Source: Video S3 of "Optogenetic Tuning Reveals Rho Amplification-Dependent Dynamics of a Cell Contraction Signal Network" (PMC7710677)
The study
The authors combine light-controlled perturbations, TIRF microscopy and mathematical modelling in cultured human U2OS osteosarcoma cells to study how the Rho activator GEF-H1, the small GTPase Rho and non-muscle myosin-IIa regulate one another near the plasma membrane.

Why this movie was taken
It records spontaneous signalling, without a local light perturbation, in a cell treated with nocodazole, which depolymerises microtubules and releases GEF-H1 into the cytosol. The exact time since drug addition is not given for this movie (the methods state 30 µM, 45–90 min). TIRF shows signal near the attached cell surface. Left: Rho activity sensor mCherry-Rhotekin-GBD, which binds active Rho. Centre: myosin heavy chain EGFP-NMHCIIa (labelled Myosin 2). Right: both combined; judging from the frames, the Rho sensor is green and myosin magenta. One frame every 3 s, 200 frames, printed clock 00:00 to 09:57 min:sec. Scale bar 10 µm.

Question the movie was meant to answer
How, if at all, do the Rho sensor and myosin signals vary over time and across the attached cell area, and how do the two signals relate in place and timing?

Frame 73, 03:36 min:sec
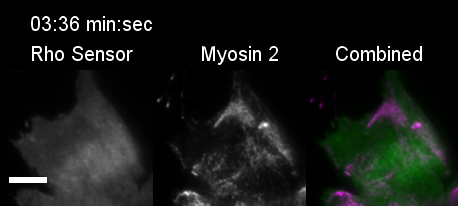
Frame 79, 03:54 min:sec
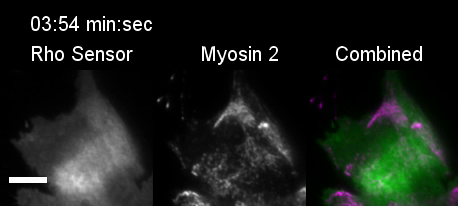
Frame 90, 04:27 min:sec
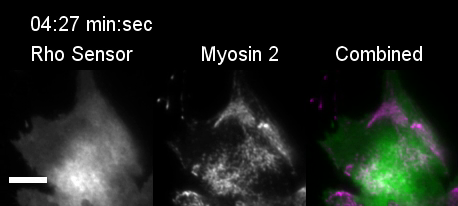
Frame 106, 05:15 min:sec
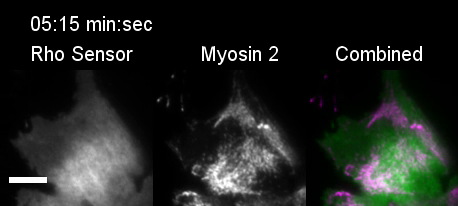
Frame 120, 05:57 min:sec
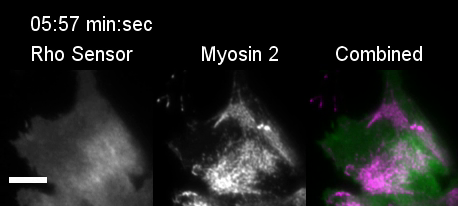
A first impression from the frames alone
The strongest, steepest Rho pulse starts from the higher myosin baseline. Seen: before pulse 2 (02:48-03:06) cell-body myosin is down to sparse puncta, and Rho takes about a minute or more to go from faint edge signal to plateau. Before pulse 3 (07:57) clearly more myosin remains, yet Rho climbs from about 08:09 to near the display limit by about 08:42. Established: in other work myosin can inhibit GEF-H1, so more residual myosin should give a later or weaker pulse. Inference: the third quiet period was longer, but amplitude and speed go the opposite way. Total myosin may therefore not be the inhibitory variable. Only an active or GEF-H1-binding fraction may count, or available GEF-H1 or other activators may rise through the recording, or a longer rest may recharge an activator pool. The ratcheting myosin trough is itself unexplained by a simple fixed limit cycle.

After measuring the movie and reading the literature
Rho pulse not weakened by more leftover myosin
In the one cell available, more myosin was left before the third Rho pulse than before the second, yet the third pulse was about as strong and only modestly faster; one such comparison cannot say whether leftover myosin restrains Rho.

What cannot be tested comes first. The claim needs many pulses in many cells, raw intensities, and a measure of active myosin and GEF-H1. This movie gives one cell and one fully recorded comparison, pulse 2 against pulse 3; no other movie pairs Rho with myosin over repeated pulses.

Within that cell, myosin is higher before pulse 3 than before pulse 2 in 97 of 107 patches, typically 1.4-1.5 fold. Flat control areas argue against bleaching or background drift. Rho peaks higher in 79 patches, but by more than 10% in only 46. The median gain is 7-8%, and amplitude above the preceding baseline is unchanged. Clipping in pulse 3 could hide some gain. The rise is faster in 70 patches, median slope ratio 1.16, partly because pulse 2 spreads in from one side while pulse 3 starts centrally; one small fixed box steepens too.

Across three pulses the title fails in most places: peak, slope and trough are all greatest at pulse 3 in 41 of 107 patches. In a region matching the authors' box, pulse 1 is strongest and steepest, after the least recorded myosin, as Fig. 2G shows, though pulse 1's start is cut off.

Does extra myosin locally change the next pulse? From pulse 2 to 3 I find no relation (0.08 for peak, -0.03 for slope), but the test is weak: only a planted peak suppression of about 30% would stand out, and for slope even 40% would not. Pulse 1 to 2 leans towards inhibition (-0.42, -0.40), while within pulse 2, myosin-rich patches rose earlier (-0.66). These conflict, so I conclude neither that myosin restrains Rho here nor that it does not.

Nor does the pairing rule out total active myosin as inhibitor. In the paper's own equations, more GEF-H1 raises troughs, peaks and slopes together, although by far more than seen.

I favour ordinary variability: a longer pulse 2 built more myosin, which had not fully cleared when pulse 3 began elsewhere in the cell. The cause is inferred. Myosin fell to a similar fraction of its peak in the lower body, not in the mid region. Rest was 4-21% longer before pulse 3, so recharge is not excluded.

The paper plots these traces (Fig. 2) and models irregularity as noise in myosin (Fig. 4), without relating trough to next pulse. Stable bundles after myosin pulses are known in U2OS cells. Graessl 2017 could not be opened.

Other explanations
1. Slow rise of available GEF-H1 or other activator (about 20%). For: integrating the paper's equations 1-3 with Table S3, raising G_T raises myosin trough, Rho peak and slope together (G_T 0.179 to 0.25: trough 0.030 to 0.035, peak 0.117 to 0.221, slope 0.0034 to 0.0134; ramps alike). Hence the pairing does not by itself rule out total active myosin as the inhibitor. Against: predicted Rho gain far exceeds the 7-8% seen; pulse 1 strongest in the authors' box; no GEF-H1 channel, so untested.
2. A stable non-inhibitory myosin fraction builds up (about 10%). For: patchy residual; stable bundles after U2OS myosin pulses (PMC7877910). Against: texture persistence over 20 frames 0.85 vs 0.81 before pulse 2. Active myosin was not measured.
3. Longer rest recharges an activator (about 10%, raised after measurement): rest is 4-21% longer, but largest in the authors' box, where pulse 3 is not stronger.
4. Display, clipping, focus or drift: about 3% for the trough; clipping genuinely limits peak comparison.
5. Myosin does restrain pulses but the effect is too small to show here: compatible with 1 and with the favoured reading. Against a null: pulse 1 to 2, patches gaining more myosin had lower peak and slope ratios (-0.42, -0.40), at the edge of the null range computed for pulse 3, with a cut-off start.
6. Starting where myosin is low: not supported (pulse 2 start site rank 0.95-0.96, pulse 3 0.32-0.55).

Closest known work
Nearest: PMC7710677 (source; opened: text, Figs 1, 2, 4, S3, supplement). Same cell and traces, variability attributed to noise in myosin. Left as new: only the unreported pairing of a higher trough with a not-weaker pulse, in one cell, one comparison.
PMC7877910 (opened, passages): U2OS myosin IIA pulses, mostly transient, some leaving stable bundles; pulses persist in blebbistatin. Differs: no nocodazole, and no next-pulse Rho measure in the passages read.
PMC11966648 (opened, passages): analysis of the same Rho/GEF-H1/myosin model; theory.
PMC9000090 (opened, passages): Rho-actomyosin model with activator-dependent pulses and mechanical memory; theory, different inhibitor.
PMC13646499 (opened, passages): same group later, restates myosin competition with GEF-H1; no trough-to-pulse analysis found.
PMC4445457 (title/abstract only): ratcheted pulses in Drosophila.
Graessl et al. 2017, the key earlier experimental paper, was not in the open collection; it may contain this.

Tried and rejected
First draft claim that leftover myosin does not predict pulse strength: withdrawn as too strong, since planted-effect controls show low power.
Other correlations, all reported: onset myosin change vs amplitude change -0.25, rise -0.15, slope 0.03, peak 0.14; within pulse 2, patches with more myosin rose EARLIER (-0.66), within pulse 3 -0.15; myosin vs amplitude within a pulse 0.08 and 0.20. The -0.66 runs against simple local inhibition but may reflect where the wave began. Relative trough vs peak ratio 0.25, slope 0.16, inside the null range computed for absolute trough change.
Start in a myosin-poor gap, suggested by contours: failed. Exceptional residual persistence: not seen. G_T drift: right direction, too large.
Missing and not runnable here: raw intensities, many cells and pulses, GEF-H1 and phospho-myosin imaging, recording from drug addition.

